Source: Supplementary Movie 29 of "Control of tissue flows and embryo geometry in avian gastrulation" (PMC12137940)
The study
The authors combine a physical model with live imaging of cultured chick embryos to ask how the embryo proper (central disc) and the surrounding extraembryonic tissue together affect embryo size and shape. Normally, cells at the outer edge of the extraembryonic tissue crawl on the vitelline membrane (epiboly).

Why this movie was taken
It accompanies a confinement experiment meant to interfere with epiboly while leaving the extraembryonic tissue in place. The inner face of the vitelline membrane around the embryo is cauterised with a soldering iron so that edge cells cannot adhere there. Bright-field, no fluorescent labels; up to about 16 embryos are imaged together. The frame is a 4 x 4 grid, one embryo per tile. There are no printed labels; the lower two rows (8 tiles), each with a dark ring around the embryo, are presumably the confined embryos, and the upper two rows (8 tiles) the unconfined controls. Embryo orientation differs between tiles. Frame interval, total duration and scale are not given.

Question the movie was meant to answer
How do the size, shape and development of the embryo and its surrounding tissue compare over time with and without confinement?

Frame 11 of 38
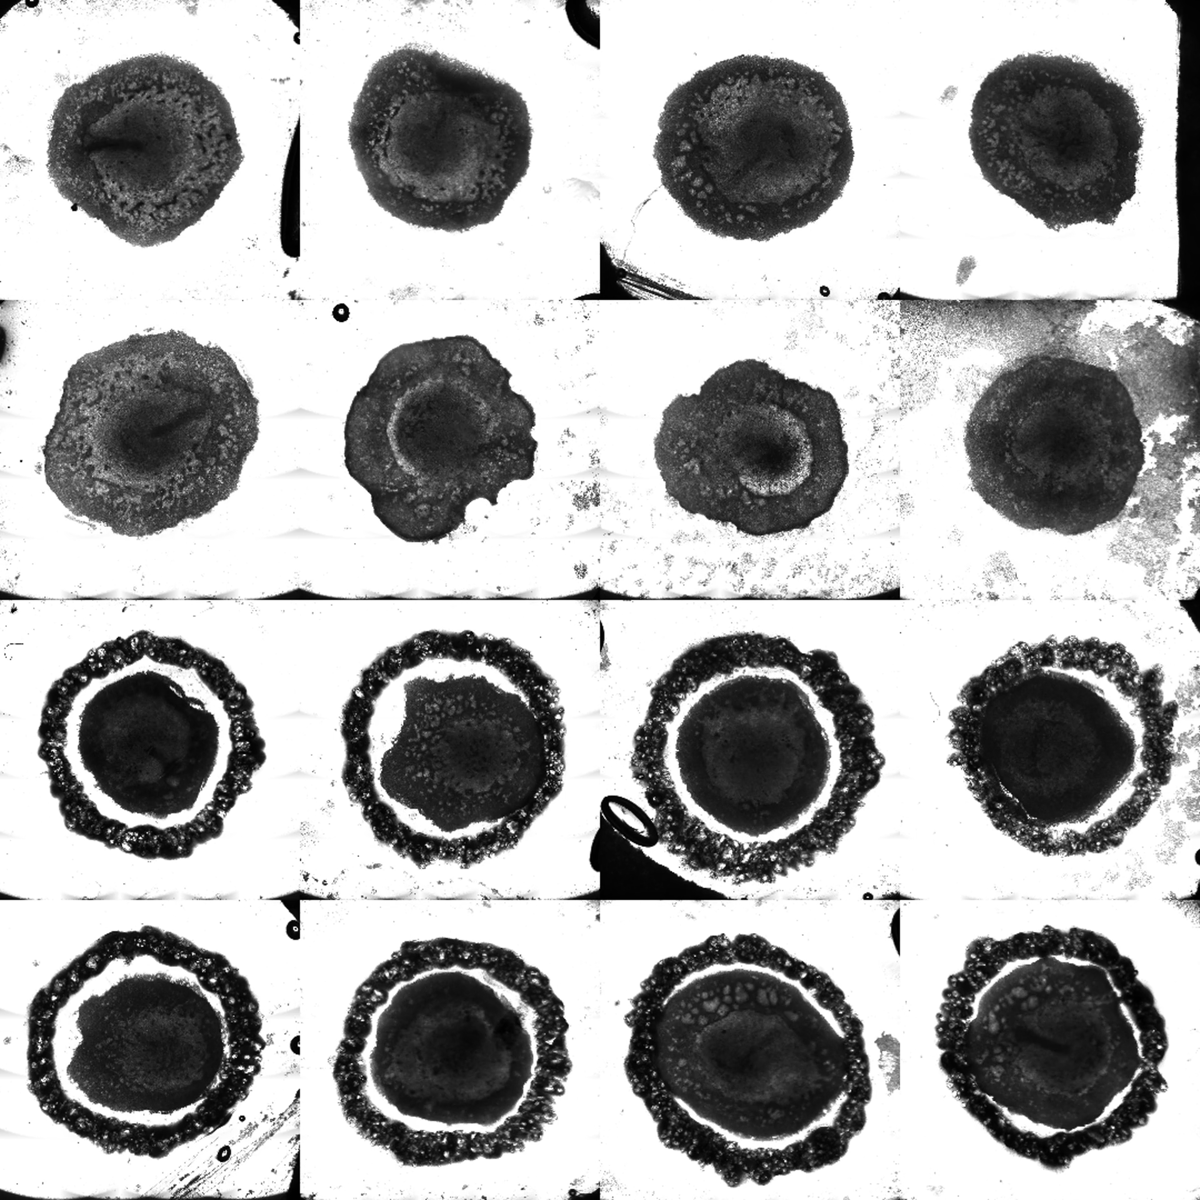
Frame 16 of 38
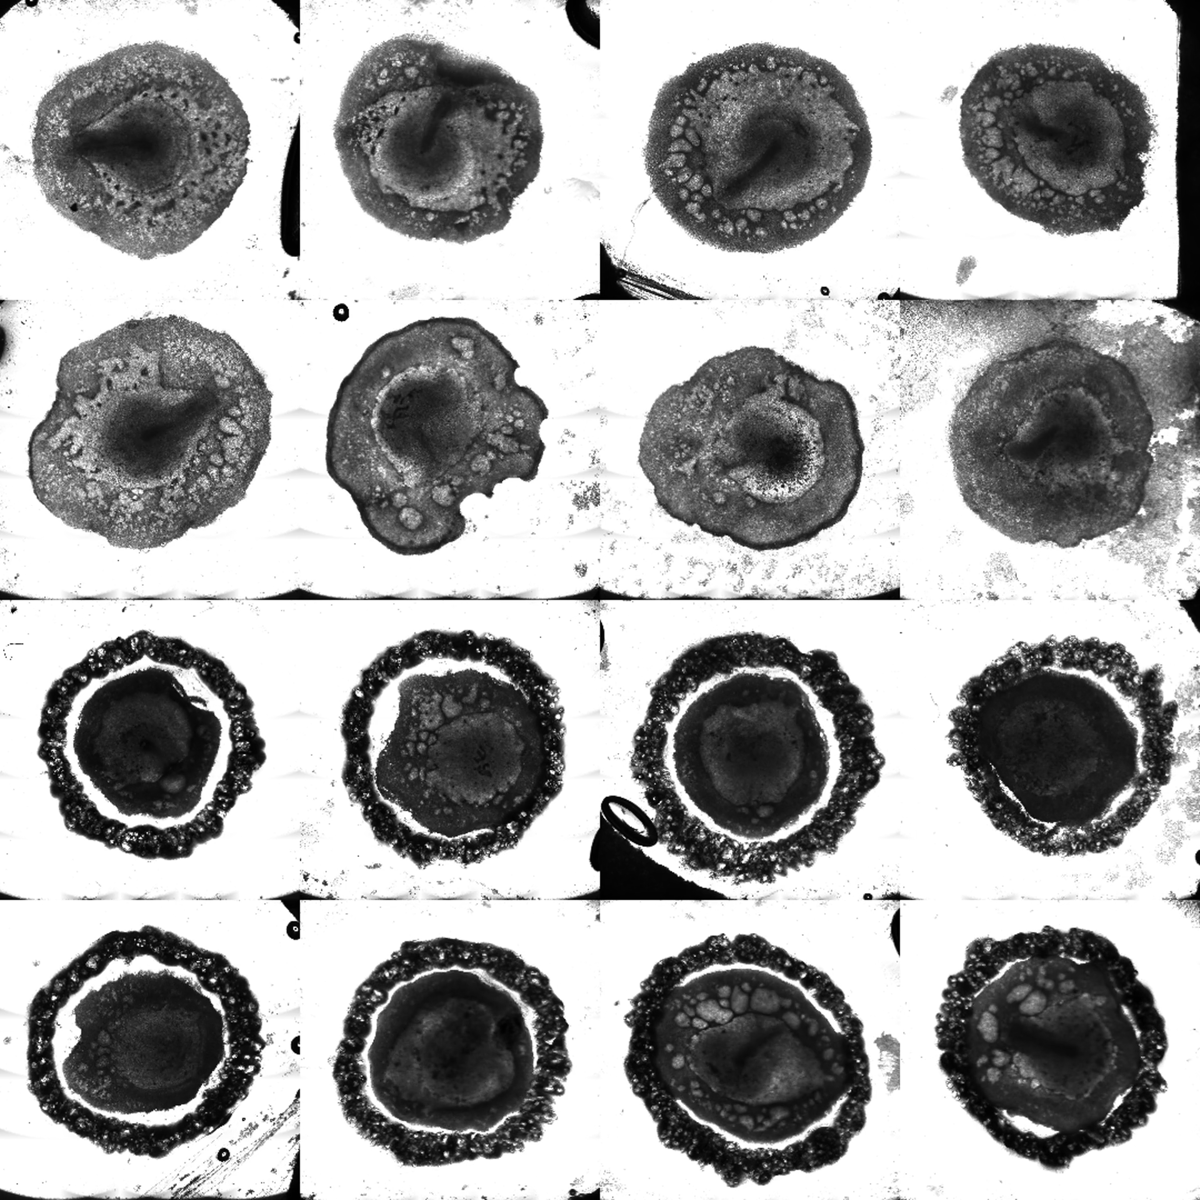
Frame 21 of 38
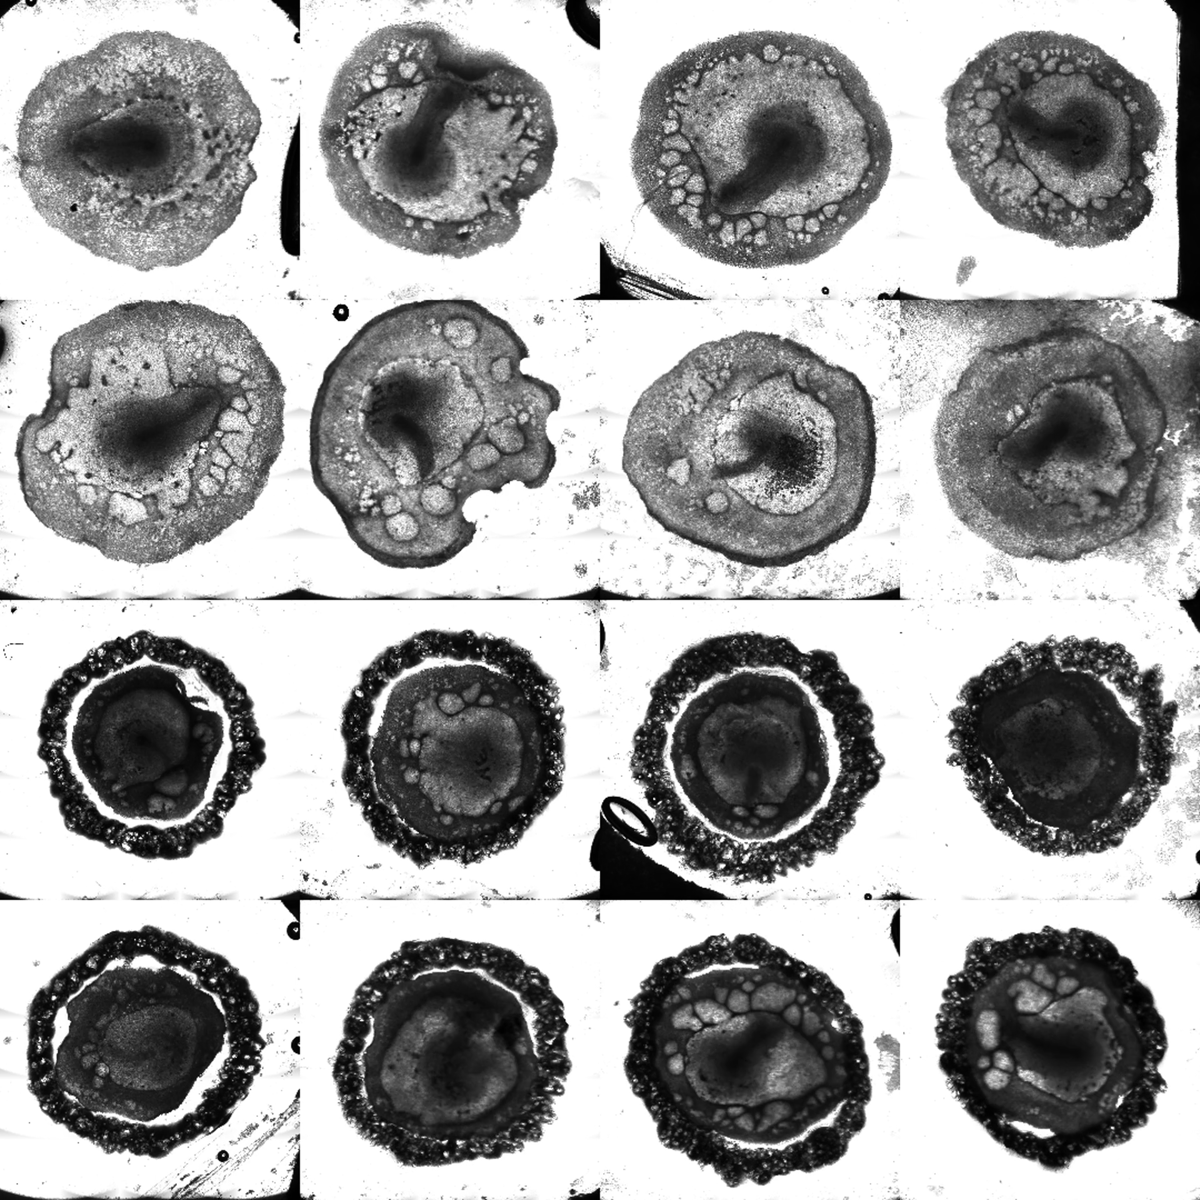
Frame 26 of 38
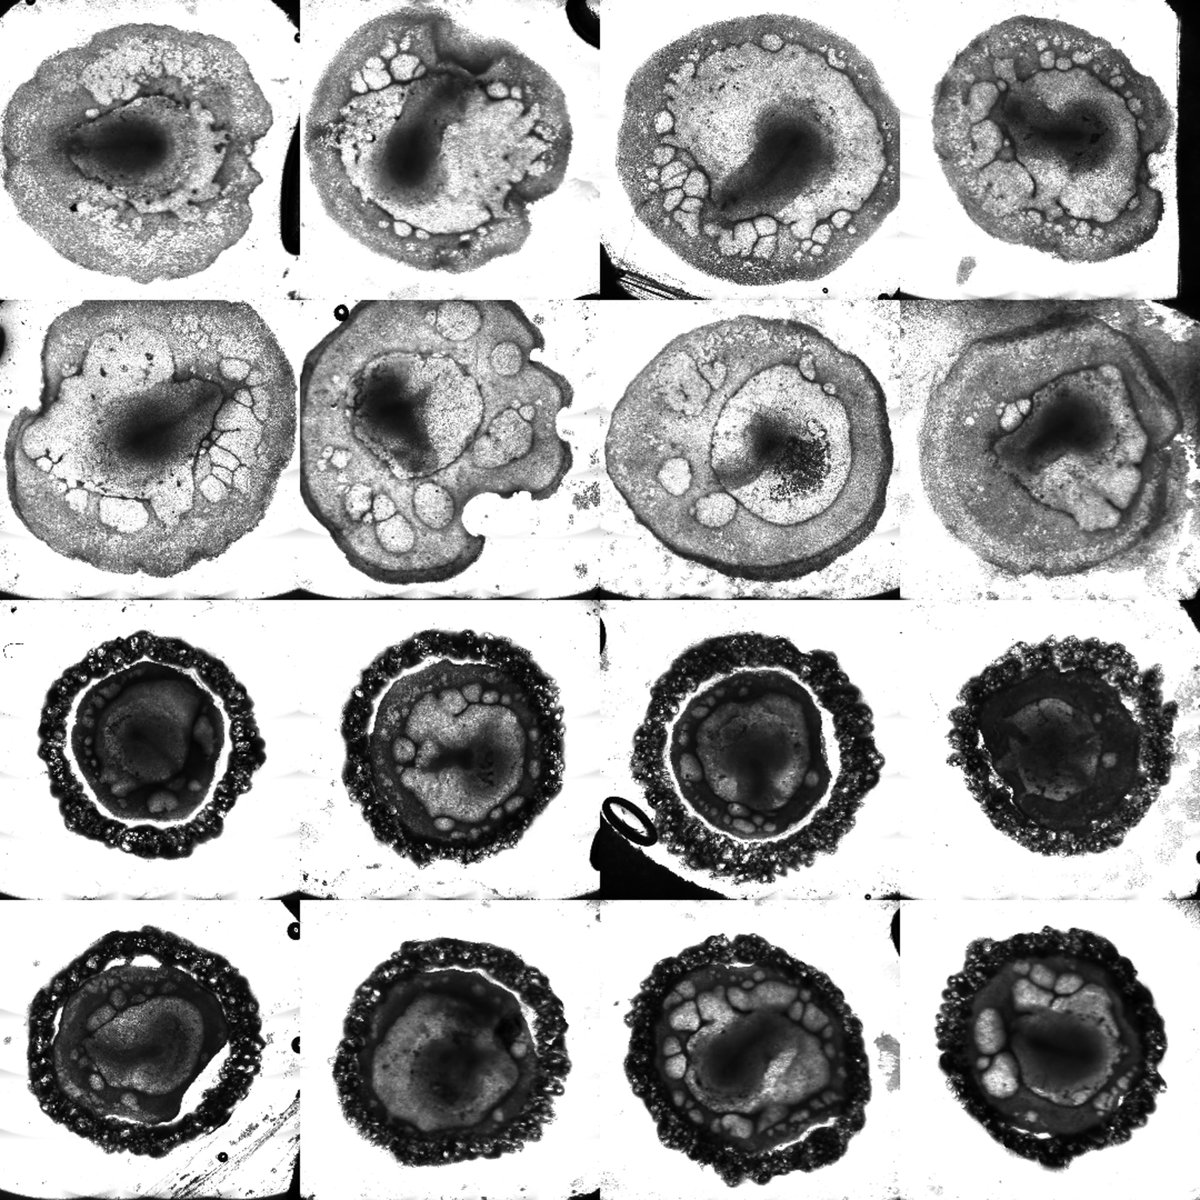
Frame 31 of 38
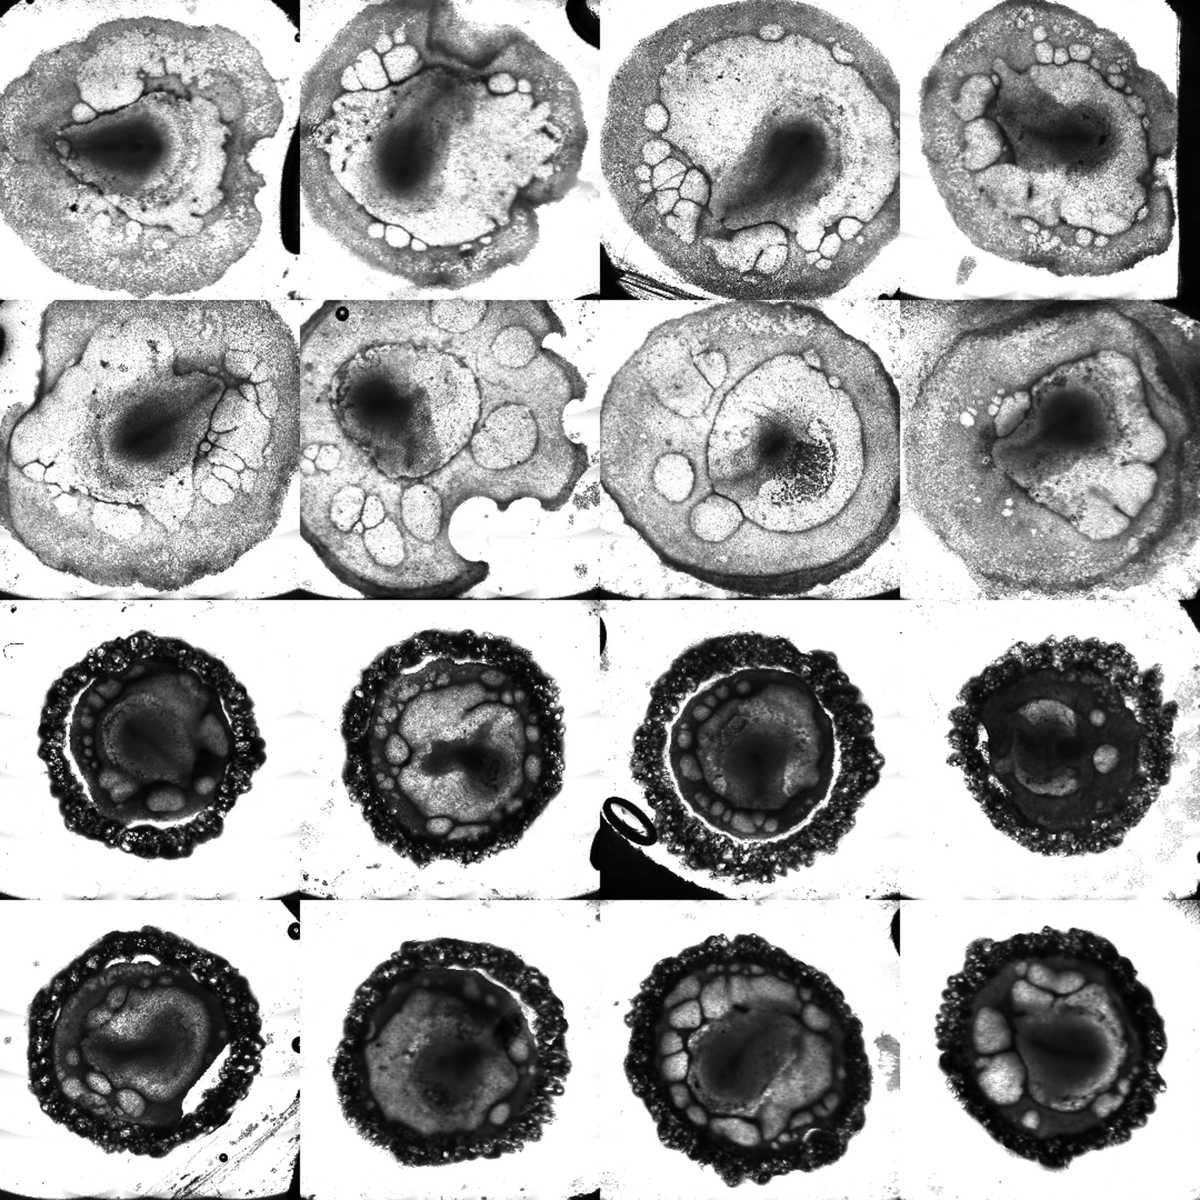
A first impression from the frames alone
Pale compartments are biased toward the posterior side and may mark polarity before the streak is clear. Seen: in the third control, pale patches collect mainly on one flank by about frames 8-10, and the streak then runs inward from that flank. In the seventh, mottled clearing starts on the side opposite the pale crescent, where the streak base later lies. In the second and sixth, large patches lie near the streak base, and the confined second embryo has its first patches on the side from which its bar later projects. Inference: the yolk-rich germ wall or the fluid space under the sheet may differ along the anterior-posterior axis, or posterior tissue may detach more readily where streak flow drags on it. The notes treat the patches as general remodelling without this bias. Counts by eye and some unclear axes limit confidence.

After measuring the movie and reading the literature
Pale patches do not reliably mark the tail end
Pale compartments open in the yolky tissue around chick embryos and lie somewhat more on the future tail side when all 16 embryos are pooled, but this is largely because that tissue is wider there, and the eight freely spreading embryos show no bias beyond it.

As a chick embryo gastrulates, the yolky area opaca around it loses its even darkness and breaks into pale compartments. The reader thought these collect on the future posterior side before the primitive streak is clear. The compartments are plain. Whether they foretell the axis needs blind axis scoring and sections; neither was possible. My axes were set by eye, and an automatic axis failed (within 40 degrees in 9 of 16).

I located pale blobs by local contrast in all 16 embryos. Before visible streak the raw pattern does lean posterior in 13 of 16 (mean +0.154, p=0.005), so the reader saw something. But the measured area opaca is also wider posteriorly in 13 of 16, and more tissue holds more patches. After correcting for tissue area the pooled lean is +0.042 (p=0.14, 11 of 16), and in the controls, where most of the claim was made, it is +0.001 (5 of 8). At the reader's frames 8-10 the pooled value is -0.038.

The named embryos explain why the eye was persuaded. Control 3 leans posterior only as much as its wide rim predicts. Control 7 leans posterior early, then reverses. Control 2 is slightly anterior early. Control 6 has its torn edge on that side. Confined embryo 2 exceeds chance at frame 8 but not at 10. Control 4, not named, is the one convincing control; controls 1, 5 and 8 lean anterior at some time.

Against my reading, confined embryos keep a posterior excess around the frames when compartments are prominent (7 of 8, p=0.040; 5 of 5 with clear axes, p=0.005). A few pooled settings also reached p=0.03-0.05. But the confined pre-streak excess is p=0.09, and at frames 8-10 it is negative, with two embryos strongly anterior. It is a lead in eight embryos, not an early polarity marker.

The paper does not discuss the compartments in the text searched; they appear unlabelled in Figs 2G and 3F and, in 3F, on most sides. Figs 1-5 and SI Figs S5, S8 and S9 were viewed. No other movie is described as bright-field, so replication was impossible. The nearest opened paper, PMC9270967, reports molecular anterior-posterior differences in the area opaca and a spongy germ wall, making a structural bias conceivable.

Conclusion: compartments and a raw pooled lean are seen; a bias beyond tissue width is not shown in controls. What the spaces are, and any role of germ wall or streak drag, is untested.

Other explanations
1. Genuine anterior-posterior difference in germ wall, shown only when spreading is blocked (about 15%). For: confined 7/8 and 5/5 above; known molecular differences in area opaca (PMC9270967). Against: pre-streak confined excess only p=0.09, 6/8; at frames 8-10 confined mean is negative (-0.087), with n11 and n12 strongly anterior (-0.41, -0.58); controls none.
2. Streak flow detaches posterior tissue (about 5%). For: in n13 the raw bias grows from +0.11 at f8 to about +0.6 by f19; n11 moves from anterior to neutral/posterior. Against: controls with strong streaks show none; n10 patches appear near f8-10, long before its streak is clear at about f24. No strain or detachment was measured.
3. Uneven ring contact (contributor to the confined signal, perhaps 20%, overlapping the above). For: n10 gap lies 43 deg from posterior. Against: gap offsets vary (120, 43, 157, 5, 138, 38, 141, 83 deg).
4. Illumination gradient: unlikely, since detection uses local log contrast.
5. Axis, mask and setting choice: cannot be excluded. With the failed automatic axis all excesses are near zero or negative (all pre-streak -0.046); I give this little weight because that axis is often reversed. On the 9 embryos where both axes agree, pre-streak excess is +0.028, p=0.30, 5/9.

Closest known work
Nearest: PMC9270967 (opened, passages). Area opaca differs molecularly front to back (BMP4, GATA2 anterior; WNT8C posterior), posterior area opaca can induce a streak, germ wall is a spongy multilayer of yolky cells. Same tissue and polarity question; no pale-compartment pattern found in the passages read. What is left as new: only an unproven confined-embryo lean.
PMC11785533 (opened, passages): area opaca review, germ wall structure; no such pattern found.
PMC9490332 and PMC13547755: opened with keyword search, no matches.
PMC11829775: search abstract only, Wnt from area opaca.

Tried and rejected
A local-threshold measure was dropped because it outlined embryo-proper margins and gap edges. Large patches only (sigma >=2.8) gave the opposite sign at lead -4 (-0.209, 1/10) and posterior in confined at lead +2 (p=0.011), so too unstable. Confined p values over leads and settings ranged from 0.009 to 0.94. Automatic axis: failed, 9/16 within 40 deg. Gap direction: inconsistent. A check returned no output and is not used.

